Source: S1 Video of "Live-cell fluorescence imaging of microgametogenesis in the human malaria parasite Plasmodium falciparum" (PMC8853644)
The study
The authors develop a live widefield imaging workflow to follow male gametocytes of P. falciparum (strain NF54), which live inside human red blood cells, as they form male gametes after activation. They also use it to test inhibitors.

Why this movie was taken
It is part of the basic description of microtubules in the early stages, with no inhibitor mentioned. Mature gametocytes were activated in xanthurenic acid-containing medium at room temperature (about 21°C). The only marker is SiR-tubulin (magenta), a live dye that binds microtubules; DNA and the red cell membrane are not shown. Images are maximum intensity projections of z-stacks (0.2 µm steps, 100x objective). The white box and the label "MTOC" (microtubule organising centre) in the first frame were added by the authors. The caption says "microgametocytes", so the file may join clips of more than one cell; this is unsure. Many frames are repeats. No clock or scale bar is visible in the first and last frames; most of the study's early recordings began 1–2 min after activation, but the times here are not stated.

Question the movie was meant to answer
How does the microtubule labelling in male gametocytes change, if at all, in form, position and brightness after activation?

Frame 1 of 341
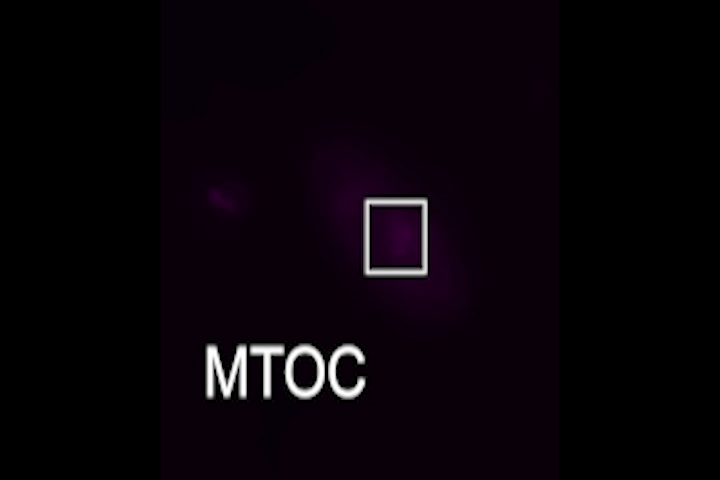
The cell is a male gametocyte of *P. falciparum* inside a human red blood cell, the stage that a mosquito takes up in its blood meal. From other work, a drop in temperature plus xanthurenic acid triggers calcium and cGMP signalling. Within about 15–20 minutes the parasite replicates its genome three times, builds spindles inside an intact nucleus, and assembles eight axonemes in the cytoplasm, one for each flagellated gamete. A microtubule organising centre (MTOC) spanning the nuclear envelope is thought to couple these tasks, with basal bodies on its cytoplasmic side and spindle poles on its nuclear side. SiR-tubulin binds polymerised microtubules, so the movie asks where polymer first forms and how it grows.

At this point the male appears to have built little microtubule polymer. SiR-tubulin gives only a weak haze along an elongated body, so the cell probably still has its mature gametocyte shape and has not rounded up. Within the haze is one slightly brighter, blurred focus near mid-cell, which the authors mark as the MTOC. It could be the first polymer nucleating there, or dye held by a compact pre-existing structure. No spindle or axoneme can be resolved. A short labelled streak lies outside this cell; its identity is unclear.

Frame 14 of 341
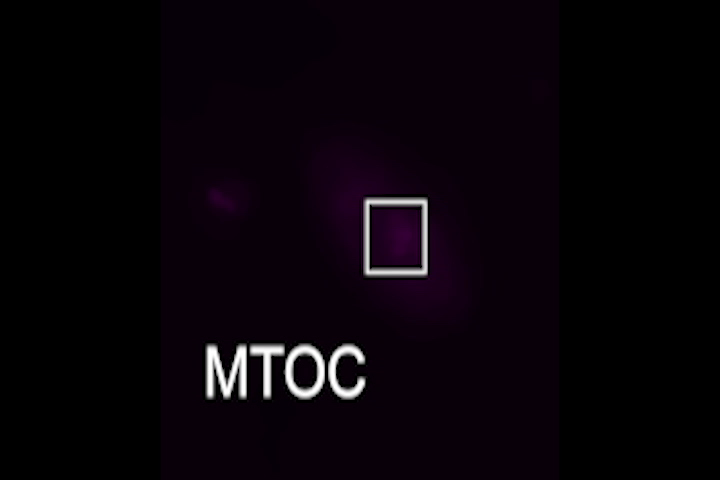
The male gametocyte shows no visible change over this interval: the SiR-tubulin focus at the MTOC keeps the same place, size and faintness, and the cell keeps its elongated outline. Because many frames in this file are repeats, and the authors' label is still on screen, this is probably one time point held for the viewer. It therefore cannot be read as a lag in microtubule assembly, nor does it tell us whether the focus is newly nucleated polymer or a structure present before activation. What would separate these is the focus brightening or lengthening once the recording advances, as expected if tubulin is being added there.

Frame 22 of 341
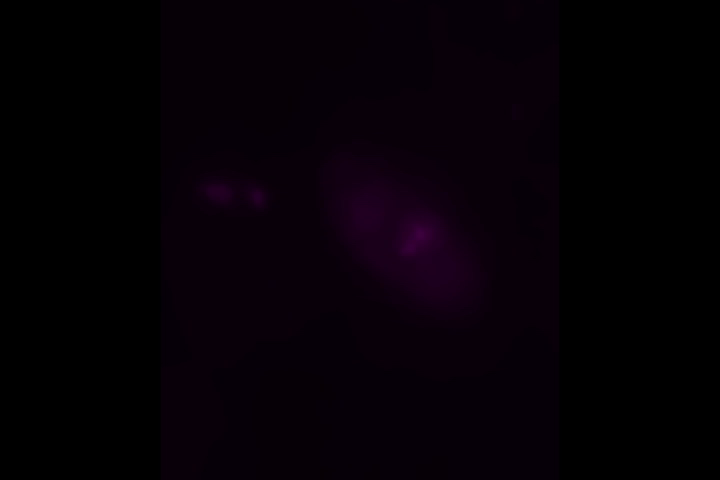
The male gametocyte now appears to be organising microtubule polymer at its MTOC. The blurred SiR-tubulin focus becomes brighter and more compact, briefly looks like two unequal, adjoining spots, then forms a short bar lying across the cell's long axis. This fits tubulin being added as the MTOC begins to divide its work. From other work, the first spindle forms between separating poles in the nucleus while basal bodies start axonemes in the cytoplasm. The bar could be either or both, since without a DNA label and at this resolution they cannot be told apart.

Part of the sharpening may be focus or cell rotation, because the streak outside the cell also resolves into two spots and shifts; persistence of the bar would favour real assembly. The gametocyte is still an elongated oval, so polymer seems to be forming before rounding up. The unchanged frames before this step support the earlier reading of a held image.

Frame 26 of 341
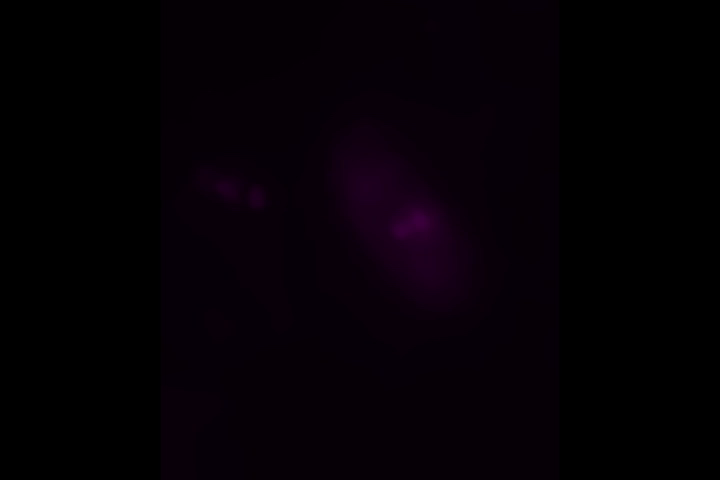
The male gametocyte keeps the short microtubule structure at its MTOC, which favours real polymer over a brief focus effect. Each time point is simply shown for a few frames here, and at the next one the whole cell has turned by a little over 10 degrees. The SiR-tubulin bar turns the same way, by about 20 degrees, and still lies across the long axis. That fits attachment to the nuclear envelope with some freedom to swing, rather than free drift in the cytoplasm.

The bar now reads more clearly as two unequal, joined lobes, with little change in length or brightness. These could be two poles with a short spindle between them, or a spindle beside early axonemes, but a tilt of the cell could also expose two lobes that were already there. There is no clear growth in this step.

The streak outside turns in the same sense, so it may be attached to the same host red cell, or the whole sample may have moved. The gametocyte remains elongated, with no sign of rounding up.

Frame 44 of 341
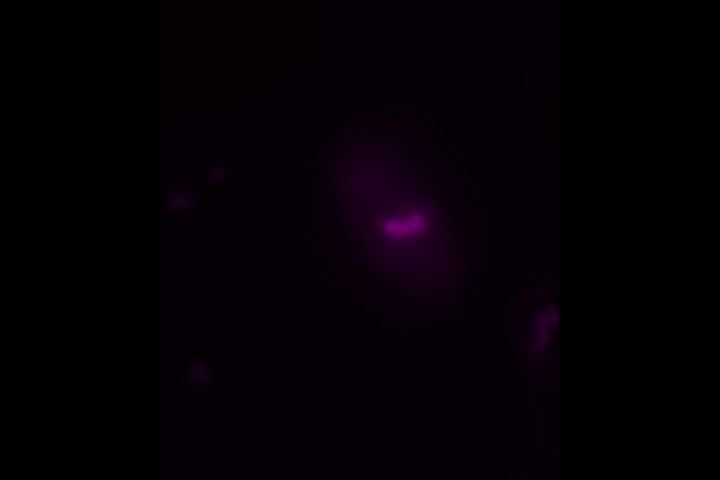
The male gametocyte is now clearly adding microtubule polymer at its MTOC. The SiR-tubulin structure first shrinks to a single spot, then brightens step by step to about twice its earlier peak and extends again into a sharp, two-lobed bar. The bar is about as long as before, so its shortening and lengthening may largely be a rod tipping in and out of the projection plane as the cell rocks. Tipping alone does not explain a bar that is both extended and much brighter, while the surrounding haze stays flat. More polymer for the dye to bind is the likely cause, perhaps with better focus or continued dye uptake contributing.

The lobes fit spindle poles moving apart, with basal bodies probably above them, but spindle and nascent axonemes still cannot be separated. The cell is still an elongated oval, but its haze has become broader for its length, from about 2.1 to 1.8 times as long as wide. This is a first hint that rounding starts while the bar is being built.

The two outside spots now separate and shift independently of the gametocyte, which weakens my suggestion that they were attached to its host cell.

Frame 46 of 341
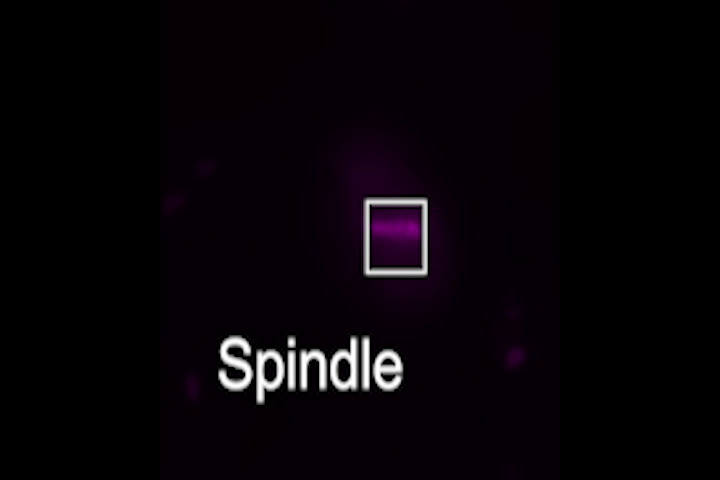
The male gametocyte's microtubules now form a straighter, more evenly labelled rod, which the authors identify as a spindle. This supports my reading of two poles joined by polymer, although SiR-tubulin alone still cannot exclude young axonemes lying alongside. The slight bend seen before is gone, and one end remains a little brighter, perhaps where more microtubules converge on a pole. From other work, such a spindle lies inside the intact nucleus with a tetrad of basal bodies already at each pole (PMC8789139), so pole separation also carries basal bodies apart in the cytoplasm.

The rod shifts sideways together with the cell. The authors' box hides its ends, so a gain in length cannot be judged. Straightening may reflect poles pushed into line or just a new viewing angle, since a neighbouring labelled structure also changes shape at this step. The cell haze does not dim, so nothing suggests the pool of unassembled tubulin is being depleted. The gametocyte is still elongated, but its outline continues to broaden, to about 1.7 times as long as wide.

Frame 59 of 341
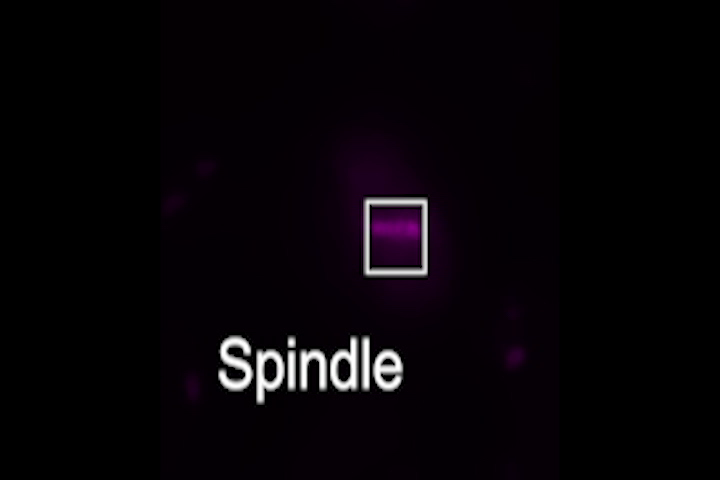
The male gametocyte shows no visible change over this interval: the SiR-tubulin rod keeps its length, straightness, brightness and slightly brighter end, and the cell haze and outlying spots also stay put. Because even those spots, which shifted independently earlier, are now motionless and the authors' label remains on screen, this is almost certainly one time point held for the viewer. It therefore cannot be read as a stable, metaphase-like pause of the spindle, nor does it test whether the straightening came from poles being pushed into line or from a new viewing angle.

When the recording advances, a rod that lengthens with its ends moving apart would support spindle elongation. Labelled filaments growing out from the ends and curving around the cell would instead point to axonemes, which from other work assemble in the cytoplasm from basal bodies tethered to the spindle poles.

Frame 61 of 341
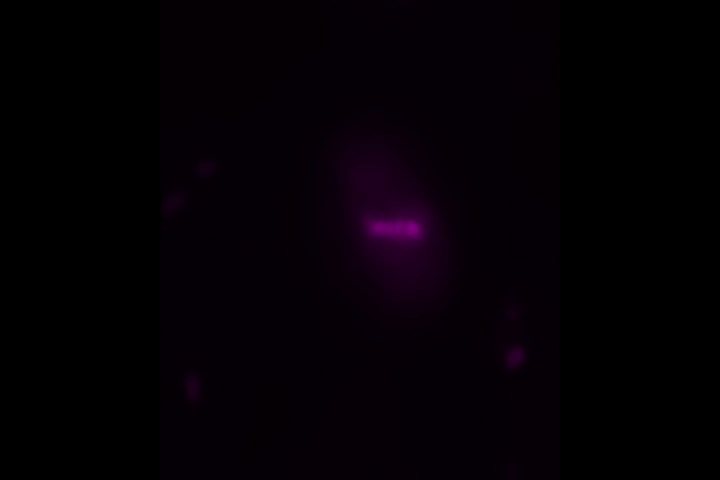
The male gametocyte has not advanced: this is the same time point, and only the authors' label has gone. The rod and outlying spots keep both position and brightness, so nothing here shows added polymer.

With the box removed, both ends of the microtubule structure can be seen, and the rod proves to be roughly a quarter longer than the two-lobed bar seen just before the label appeared. It is a compact, straight rod across the cell's long axis, spanning rather more than half the cell's width, and no labelled filament runs on from either end. That fits a short spindle inside the nucleus whose poles are moving apart, with any axonemes still too short or too closely apposed to resolve, though a rod tipping into the projection plane would also look longer. The labelling is less even than I described earlier: one end is brightest and the rod is slightly patchy along its length. The bright end could be a pole where microtubules converge, or where a basal body and young axonemes overlie it, though a tilted rod could also look lopsided.

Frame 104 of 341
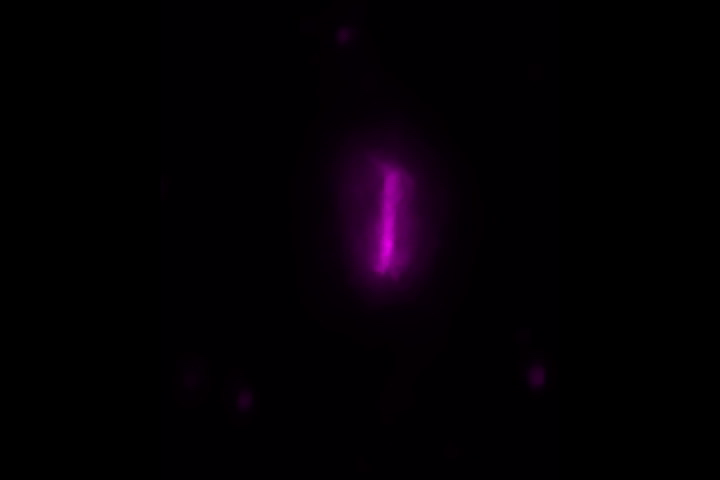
The male gametocyte is now lengthening and reinforcing its microtubule bundle while its body rounds up. The SiR-tubulin rod first swings by nearly a right angle, from across the cell toward its long axis, at nearly constant length. It then extends to about 1.6 times its former length, and total labelling more than doubles. The outlying spots do not brighten to match, so added polymer is more likely than dye uptake or a change of tilt alone. The cell's own axis turns by only about 20 degrees, so the rod pivots inside it, and any anchorage at the nuclear envelope is not fixed.

The rod bends before straightening, perhaps as it pushes against the nuclear envelope or cell boundary; turning lengthwise would give it room. Elongation fits poles being driven apart. Toward the end, fine filaments splay from both ends and faint strands lie alongside. These are probably young axonemes growing from basal bodies near the poles, although a fraying spindle bundle could look similar.

The cell haze falls from about 1.7 to 1.3 times as long as wide. It broadens as it shortens slightly, which a simple tilt would not produce, so rounding up is well under way. Glow from the brighter rod adds some apparent width, so the exact ratio is approximate.

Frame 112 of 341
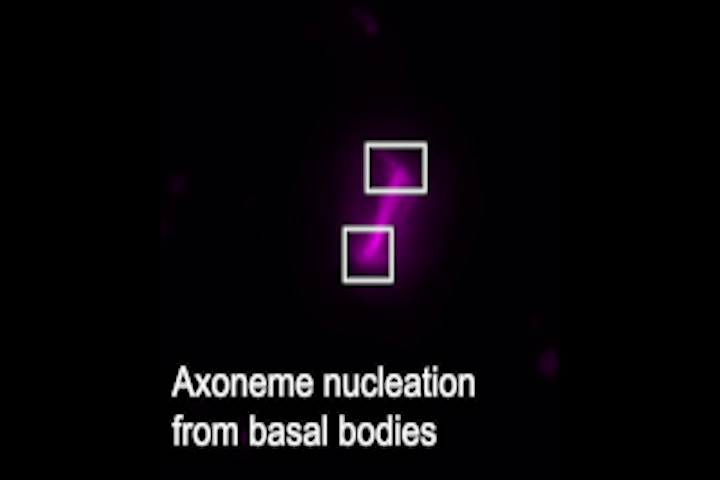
The male gametocyte appears to be starting axonemes at both ends of its microtubule bundle, as the authors now label it. The short SiR-tubulin filaments splayed from one end persist as the bundle tilts, which favours real polymer over the fraying I considered earlier. The opposite end changes from a small fork to a blurred, bright patch, so individual filaments there are no longer clear. From other work, basal bodies in the cytoplasm stay tethered to spindle poles across the nuclear envelope, with four young axonemes already growing at each pole of the first spindle (PMC8789139).

The bundle itself tilts further and bows slightly, but gains no clear length, and total labelling barely changes. This step therefore shows reorganisation rather than continued elongation or loss of polymer. The central rod is probably still spindle, with faint strands beside it possibly axonemal. The cell stays in its partly rounded state, only about a quarter longer than wide.

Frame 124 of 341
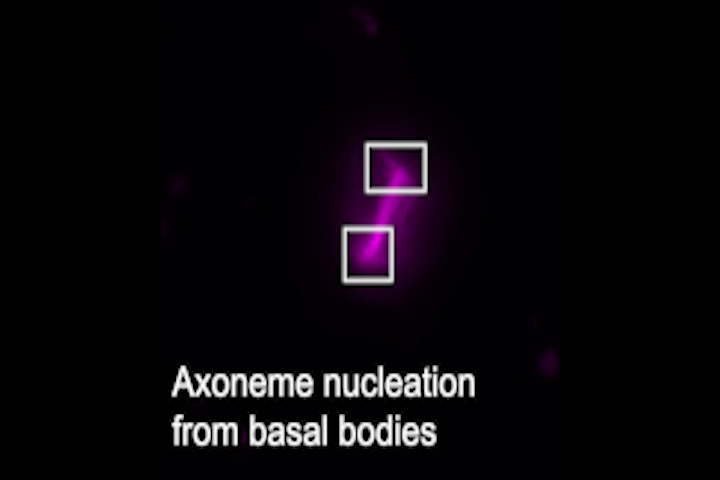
The male gametocyte shows no visible change over this interval: the bowed SiR-tubulin bundle, the filaments splayed at one end and the blurred bright patch at the other all stay as they were. The outlying spots are equally still and the authors' label remains, so this is almost certainly one time point held for the viewer. It cannot be read as a pause in axoneme growth or spindle elongation.

The held view does show that one faint filament leaves the splayed end at an angle to the bundle, while a second arm on the other side seems to run into the dim strand alongside it. That arrangement fits young axonemes diverging from basal bodies at a spindle pole, one perhaps growing back past the nucleus, but spindle microtubules peeling off the bundle are not excluded. Filaments that lengthen and curve around the cell periphery would favour axonemes.

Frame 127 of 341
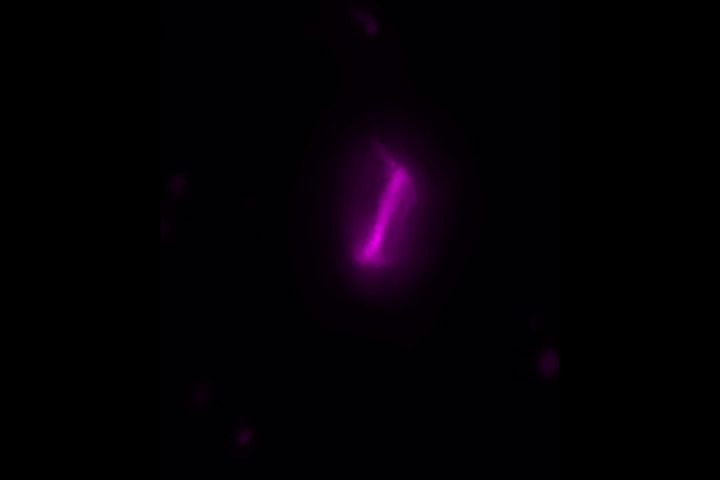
The male gametocyte has not advanced: this is the same time point with the authors' boxes removed, and the SiR-tubulin bundle and outlying spots keep their positions and brightness.

With the boxes gone, the arrangement at both ends favours young axonemes more strongly. One filament runs outward from one end of the bundle for over a third of the bundle's length, and a dimmer strand leaves the same end, bows away and curves back alongside it. Microtubules of a spindle enclosed in the nucleus would be expected to converge between the poles. Filaments diverging beyond a pole and bending back instead fit axonemes growing from basal bodies in the cytoplasm, perhaps around the nucleus, though no nuclear marker confirms this.

The opposite end flares briefly to both sides, so the fork I described as lost in a blurred patch is probably still there. Its axonemes may be shorter, or simply tilted out of view.

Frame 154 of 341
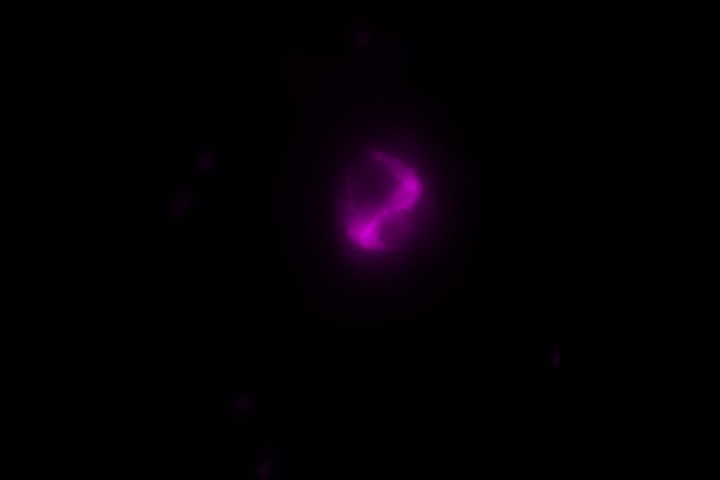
The male gametocyte is extending axonemes from both ends of its microtubule bundle while the bundle itself changes form. The SiR-tubulin bundle swings obliquely and bows, and late in the interval its centre dims by roughly 15 per cent as both ends broaden into bright wedges. Total labelling is unchanged, so this is a modest shift of label toward the ends. It could mean that the first spindle is starting to break down between separated poles, but a bowed bundle partly leaving focus could look similar. From other work, each pole then divides for the next round of mitosis; the broad ends could be new spindles forming, or clustered basal bodies and axonemes, which this dye cannot separate.

At one end the outward filament becomes thicker and curves inward. A second filament now rises from the opposite end along the cell's edge, supporting the idea that axonemes there were short or out of view. Such curving favours cytoplasmic axonemes following the cell boundary.

The cell haze continues to round up and is now close to circular in projection. The two ends of the bundle stay about as far apart, so no shortening of the spindle is shown.

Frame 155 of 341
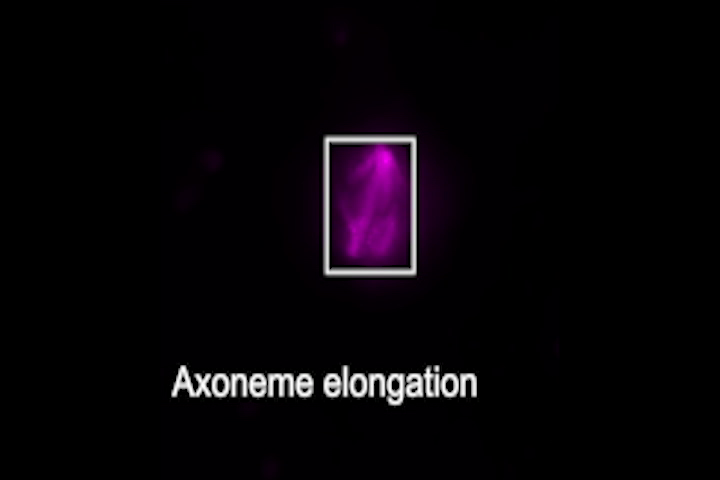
The male gametocyte's microtubules now look like a set of separate filaments rather than one bundle with two flared ends, fitting the axoneme elongation the authors label here. SiR-tubulin strands fan out from one bright focus, probably clustered basal bodies or a pole. At the opposite side of the cell lie a forked strand and a separate, broader loop-like one. From other work, axonemes elongate directly in the cytoplasm, without the intraflagellar transport that builds most cilia (PMC8789139).

This large change in one step probably also reflects the cell rolling, or a gap in the recording; the outlying spots shift only slightly, so it is probably the same cell. Total labelling is about 15 per cent higher than just before, but a single step that also changes the view does not establish new polymer.

A continuous strand now runs across the cell where the centre of the bundle had dimmed, which weakens my suggestion of spindle breakdown. It could be an axoneme or remaining spindle. The filaments overlap too much to count toward eight.

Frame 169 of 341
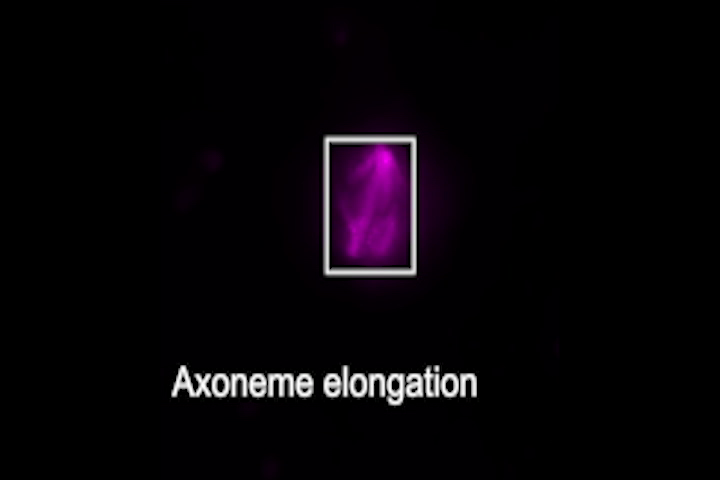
The male gametocyte shows no visible change over this interval: the SiR-tubulin strands fanning from the bright focus, the forked strand and the broader loop at the far side, and the outlying spots all stay exactly as they were. With the authors' label still on screen, this is almost certainly one time point held for the viewer, so it cannot be read as a pause in axoneme elongation. It also does not settle whether the strand running across the cell is an axoneme or remaining spindle.

When the recording advances, strands that lengthen and bend along the cell edge would support axonemes, which from other work come to coil around the periphery as the parasite rounds up. A straight strand that stays between two foci, or shortens and vanishes, would better fit spindle. The authors' box closely frames the labelled strands, so any faint tips reaching beyond them could be hidden.

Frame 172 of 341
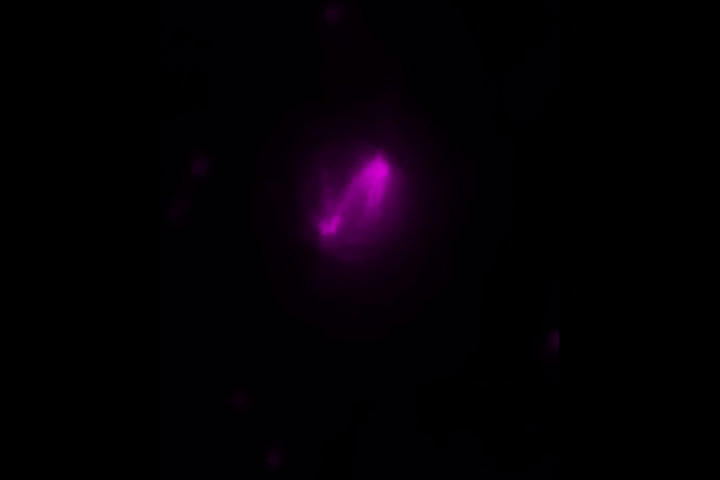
The male gametocyte keeps its microtubules organised around two opposing foci, with a fairly straight SiR-tubulin strand between them. The brighter focus is now a broad wedge with a second, shorter arm. The other has condensed into a small, bright fork, from which a faint strand rises along the cell edge. These could be clustered basal bodies with axonemes fanning out, or poles dividing for another mitosis. The straight connection leans slightly toward remaining spindle, but does not exclude an axoneme.

Before this change, removing the authors' box exposed no strand tips beyond it. The foci then lie closer together and the broad loop is no longer distinct, which probably reflects the cell rolling rather than depolymerisation. Total labelling drops back slightly, which fits a change of view. The outlying spots also move and sharpen, so brighter foci do not prove added polymer.

A faint arc now follows the cell margin beyond the fork, possibly an axoneme bending around the periphery. The haze stays nearly circular in projection, so the cell is already largely rounded and this step adds little to that.

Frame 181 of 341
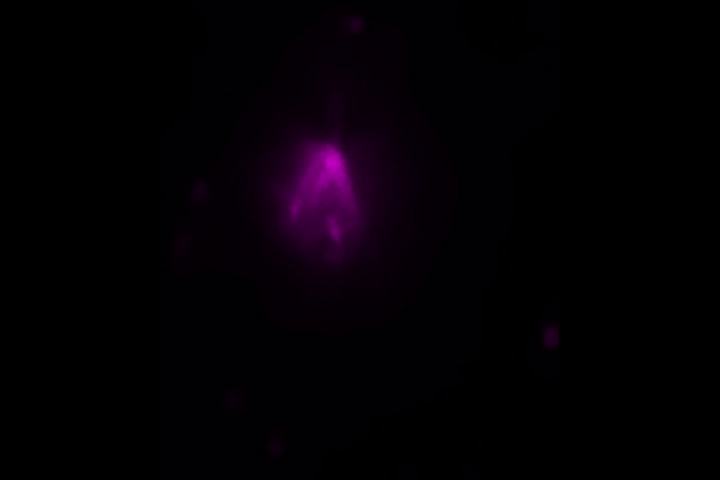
The male gametocyte now shows several axonemes fanning from one clustered set of basal bodies, as far as SiR-tubulin can tell. Over a few successive views, the bright focus resolves into a tent of diverging arms: two long ones reach down opposite sides of the cell, with shorter strands between. A single spindle should converge on an opposite pole, so this favours axonemes. However, the arm ending at a small bright spot, probably the former straight connection, could still be spindle.

The fork at the far pole gives way to a short bar at the cell's flank, while a separate spot appears deeper in the cell and later looks like a short rod. These could be poles separating for the next mitosis, small new spindles, or axonemes seen nearly end-on. The abrupt change, with outlying spots also shifting, suggests the cell rolled, so neither splitting nor growth is proven.

Total labelling falls by about a tenth, which a change of view could explain, and the cell outline stays nearly circular. A very faint zone beyond the focus is too weak and diffuse to call an emerging flagellum.

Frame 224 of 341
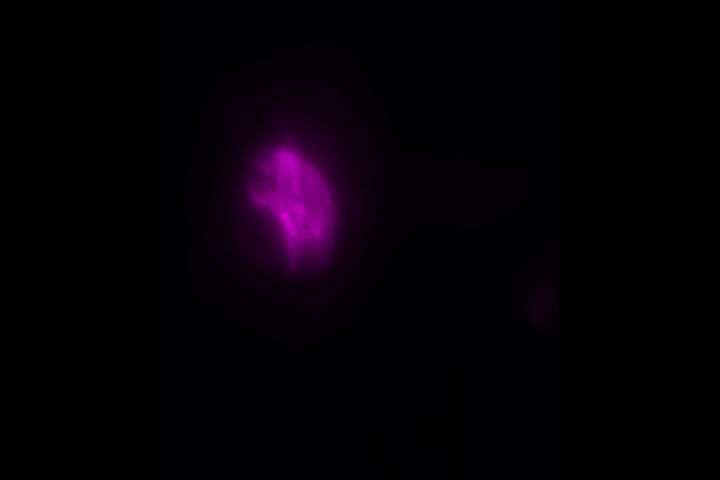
The male gametocyte is now building up its axonemes, turning the open tent into a dense, curved basket of SiR-tubulin strands. The arms on both flanks gradually reach farther from the bright focus, more strands fill the space between, and the separate short rod at the far end merges into a second bright, branching region. Total labelling rises by about half. Most of that rise comes while the outlying spots hold their brightness, which favours added polymer over dye uptake, although a focus change could contribute late on. The far region could be a second basal-body cluster with axonemes growing back through the cell, or small spindles overlapped by axoneme tips.

The last step is abrupt: strands cross and bundle, one edge bows smoothly, and short arms project from the opposite side. Bowing fits axonemes bending against the cell boundary, but with most outlying spots now lost, rolling or a recording gap probably contributes. Overlap prevents counting axonemes or spindles. The earlier faint zone beyond the focus has not become a flagellum, and no gamete is emerging.

